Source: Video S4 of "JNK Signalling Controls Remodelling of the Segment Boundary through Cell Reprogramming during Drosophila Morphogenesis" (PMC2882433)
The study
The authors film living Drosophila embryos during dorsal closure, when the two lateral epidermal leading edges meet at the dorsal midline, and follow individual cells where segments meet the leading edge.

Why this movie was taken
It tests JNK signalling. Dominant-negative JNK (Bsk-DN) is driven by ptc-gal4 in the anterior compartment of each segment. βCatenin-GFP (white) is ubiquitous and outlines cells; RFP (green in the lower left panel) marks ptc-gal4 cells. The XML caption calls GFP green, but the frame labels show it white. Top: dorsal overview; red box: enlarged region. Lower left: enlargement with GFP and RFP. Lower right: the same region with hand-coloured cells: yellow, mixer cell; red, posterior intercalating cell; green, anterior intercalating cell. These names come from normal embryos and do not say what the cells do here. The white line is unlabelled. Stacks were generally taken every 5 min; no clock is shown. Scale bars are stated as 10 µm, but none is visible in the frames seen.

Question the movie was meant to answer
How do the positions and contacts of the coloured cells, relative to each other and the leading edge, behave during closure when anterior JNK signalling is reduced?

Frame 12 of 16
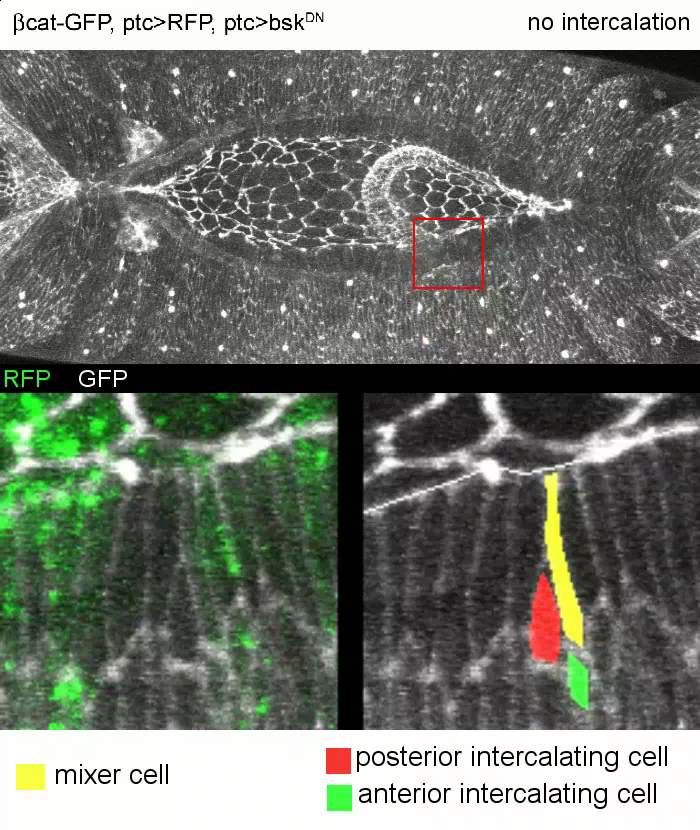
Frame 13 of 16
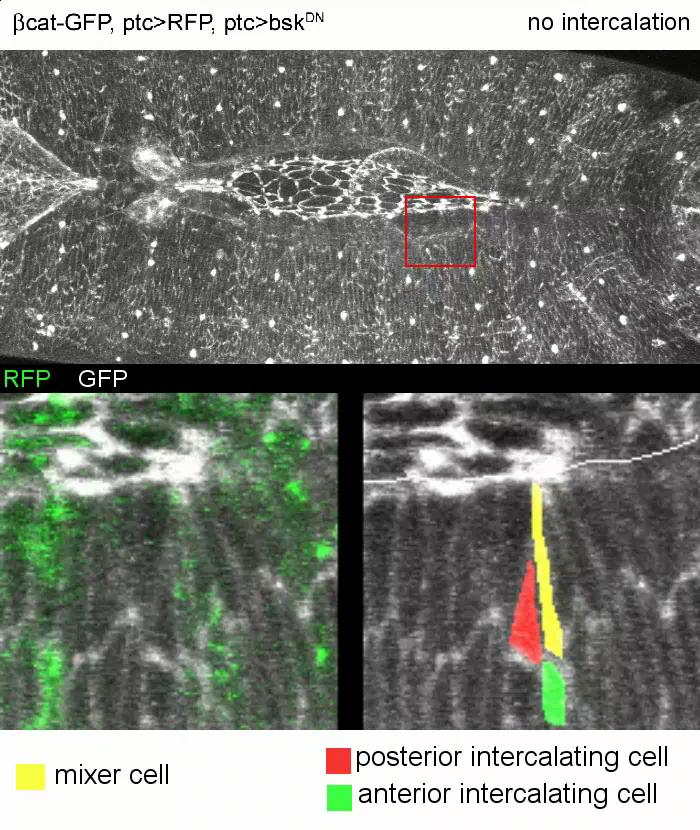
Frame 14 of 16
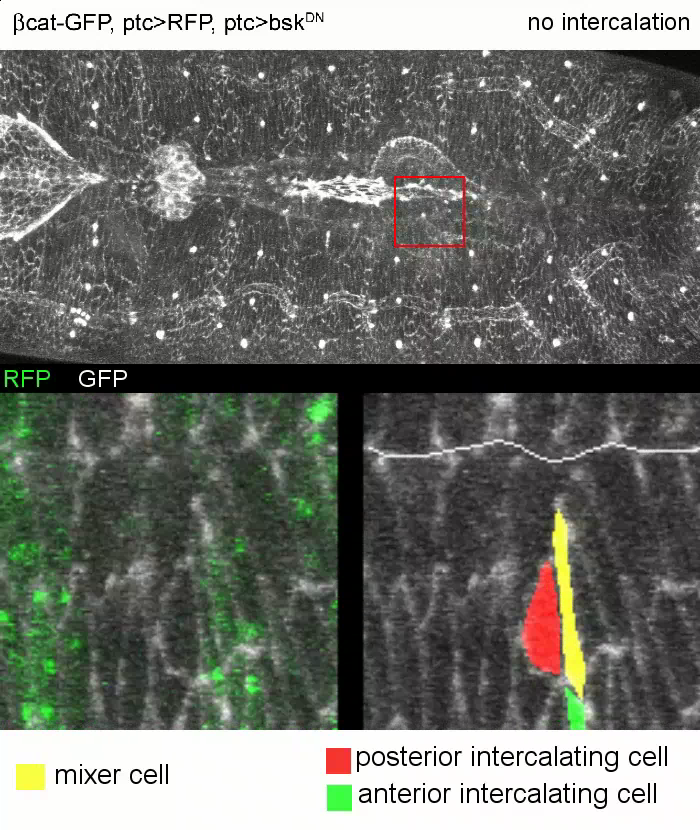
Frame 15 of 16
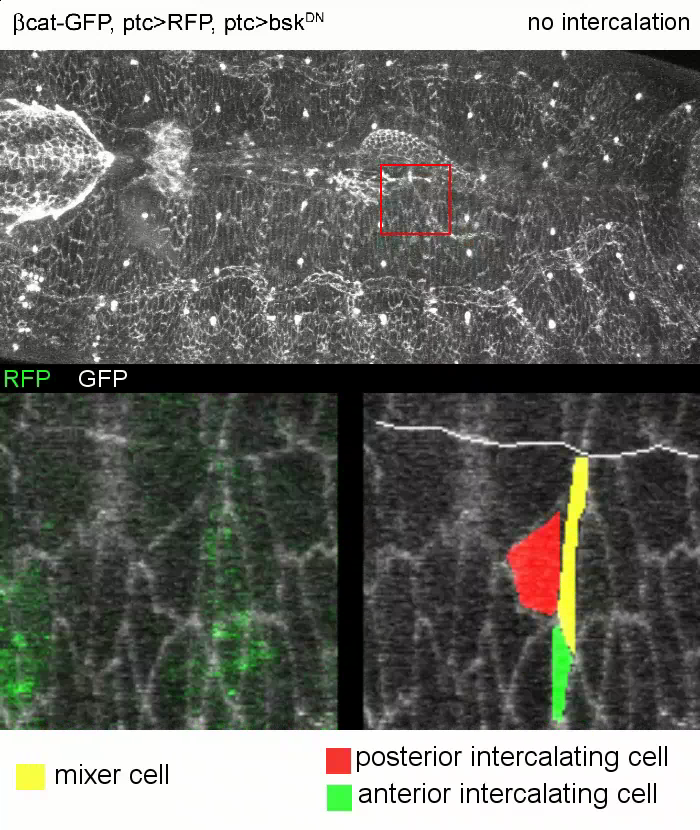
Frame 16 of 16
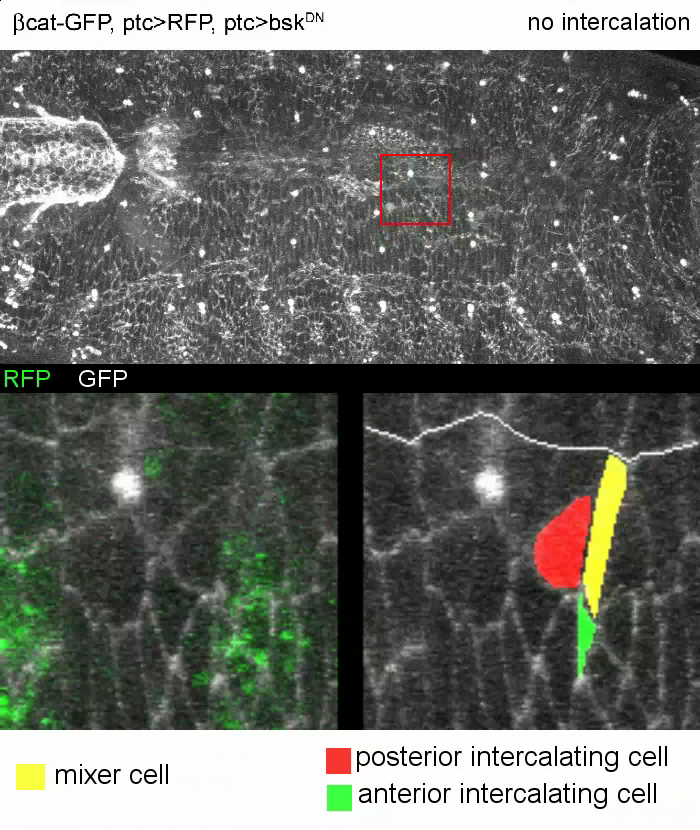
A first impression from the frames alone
The posterior-compartment cell slides dorsally along the mixer, although it never inserts. The earlier notes stress conserved order. The relative positions of the cells' ventral ends show shear. In frames 1-11 the posterior intercalating-position cell's base lies below the mixer's ventral tip. In frame 12 the offset shrinks, by frame 13 the ends are about level, and in frames 14-16 the base sits clearly above the mixer's ventral tip, most in frame 15. Part of this comes from the mixer extending ventrally, but the offset persists after the mixer shortens. Inference: the first half of the rearrangement, sliding along a shared junction, may still occur under Bsk-DN. The block may lie at the last step, gaining contact with the amnioserosa before that interface disappears. This differs from a complete absence of junction remodelling.

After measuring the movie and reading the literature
Late cell offset is unlike normal intercalation
At one boundary of one fly embryo with JNK signalling reduced in front-compartment cells, a second-row cell ends up beside a stretched edge cell, an arrangement opposite to that at all five boundaries coloured in a normal embryo, so it does not look like a half-finished normal rearrangement, though its cause is untested.

What cannot be tested comes first. The claim needs vertex tracking at several Bsk-DN boundaries; only one boundary, seven time points and hand outlines are available. Cause and mechanism are untested.

The geometry is real at that boundary (1 of 1). The posterior (red) cell's base lies 24 px below the mixer's ventral tip at first, 5 px below at 107 min, and 24, 38 and 30 px above it at 142, 177 and 213 min. RFP supports compartment identity at 7 of 7 time points.

The reader inferred sliding as the first half of intercalation. Some shear is supported. Over the whole film 32 of the 54 px offset change is movement of red relative to the green anterior cell, and 22 px is shared with green as the mixer's tip passes both. In frames 12-15 the balance turns: 36 of 54 px is shared. The shared part is the majority in 7 of 14 intervals, so neither part dominates. The red/green side edge falls from 24 rows to 0-7. Junction remodelling is therefore probably not wholly absent.

The link to normal intercalation is not supported. In wild type the posterior intercalating cell's base stays ventral of the mixer's tip at 5 of 5 boundaries in Video S1, including after fusion (300 of 301 measurements), and at 1 of 1 in Video S2 (26 of 26 frames). Normal insertion is therefore not marked by the base rising past the mixer tip. It occurs posterior to a short mixer, between it and the anterior cell. Here red lies on the anterior flank of a mixer that has lengthened.

Several measurements go against this reading. The red apex comes nearer the mixer's dorsal end in frames 12-13 (101 to 74 px), while amnioserosa is still there, although it had first receded from 51 px. Timing does not discriminate: the crossing falls between 107 and 142 min, bracketing local fusion, and two wild-type boundaries approach the edge late. Individual red/green steps are near outline error. A swap between two posterior cells is not excluded.

Best explanation (about 60%, inference): the mixer extends ventrally past both neighbours, with a local corner shift of red against green; the reader's half-completed intercalation gets about 15%, separate slippage about 15%, outline error about 10%. Unequal relaxation after fusion is plausible but unmeasured.

The paper prints these stills in Fig S4 and Fig 4A without describing the offset in the passages read; it reports absent intercalation, with near-zero counts in n=6. The nearest paper opened is the source itself; PMC6469929 describes related cell addition and fusion remodelling. New is only the measured offset and contact loss at one boundary.

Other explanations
A. First half of intercalation runs and the last step is blocked (the reader's view): about 15%. For: red/mixer edge grows from 24 to about 100 rows; apex distance falls from 101 to 74 before local closure and to 52-55 later. Against: that distance had first doubled from 51, so net change in frames 1-15 is +4 px; base offset opposite to wild type at 6 of 6 boundaries in two movies; wrong flank of the mixer; red/green edge lost rather than kept.
B. Genuine slippage of posterior against anterior cells, separate from intercalation: about 15%. For: red base moves 28 px against green top in frames 1-13 and 32 px over the film. Against: most single steps are 4-14 px, near combined outline error; n=1.
C. Outline or tracking error: about 10%. For: red area triples, about 35-min gaps, frame 14's dorsal end is off the line. Against: RFP identity in 7 of 7, membranes followed. A swap between two posterior cells is not excluded.
These and the best explanation can overlap.

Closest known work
Nearest: PMC2882433 (opened, passages and figures): same movie and cells; reports no intercalation in ptc>bskDN and 3-fold dorsoventral elongation in closure. Left as new: only the measured late offset and loss of red/green side contact, at one boundary.
PMC6469929 (opened, passages): mixer and posterior intercalating cells, and interface remodelling at fusion; not this offset, no JNK loss in passages read.
PMC9148979 (opened, passages): epidermal elongation, strongest in the first row, actively resisted by the epidermis; no boundary cells.
PMC5344535 (opened, passages): JNK/segmentation crosstalk; cites mixer cells, no sliding.
Roumengous et al. 2017 (seen only in a reference list) was not found by two searches (25, 33) and was not checked.

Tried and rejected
- My first claim that most of the shift is shared with green: narrowed; majority in 7 of 14 intervals, minority over the whole film.
- My first claim that the shift mostly follows closure: dropped; the crossing brackets fusion and wild-type approach can also finish late.
- Net approach of red to the leading edge in frames 1-15: not found (51 to 55 px), although it falls after frame 12.
- Test of first-row cell shape on either side of the boundary: inspected without counting; second-row borders too ambiguous, so unequal relaxation stays untested.
- Wrong-compartment colouring: rejected.
- Frame 14 dorsal end and S2 frames 11-15 (bad colour mask) not relied on.
- One wild-type measurement of 301 was negative (-2 px); its frame was not examined.
- Other boundaries in S4's overview: not attempted.

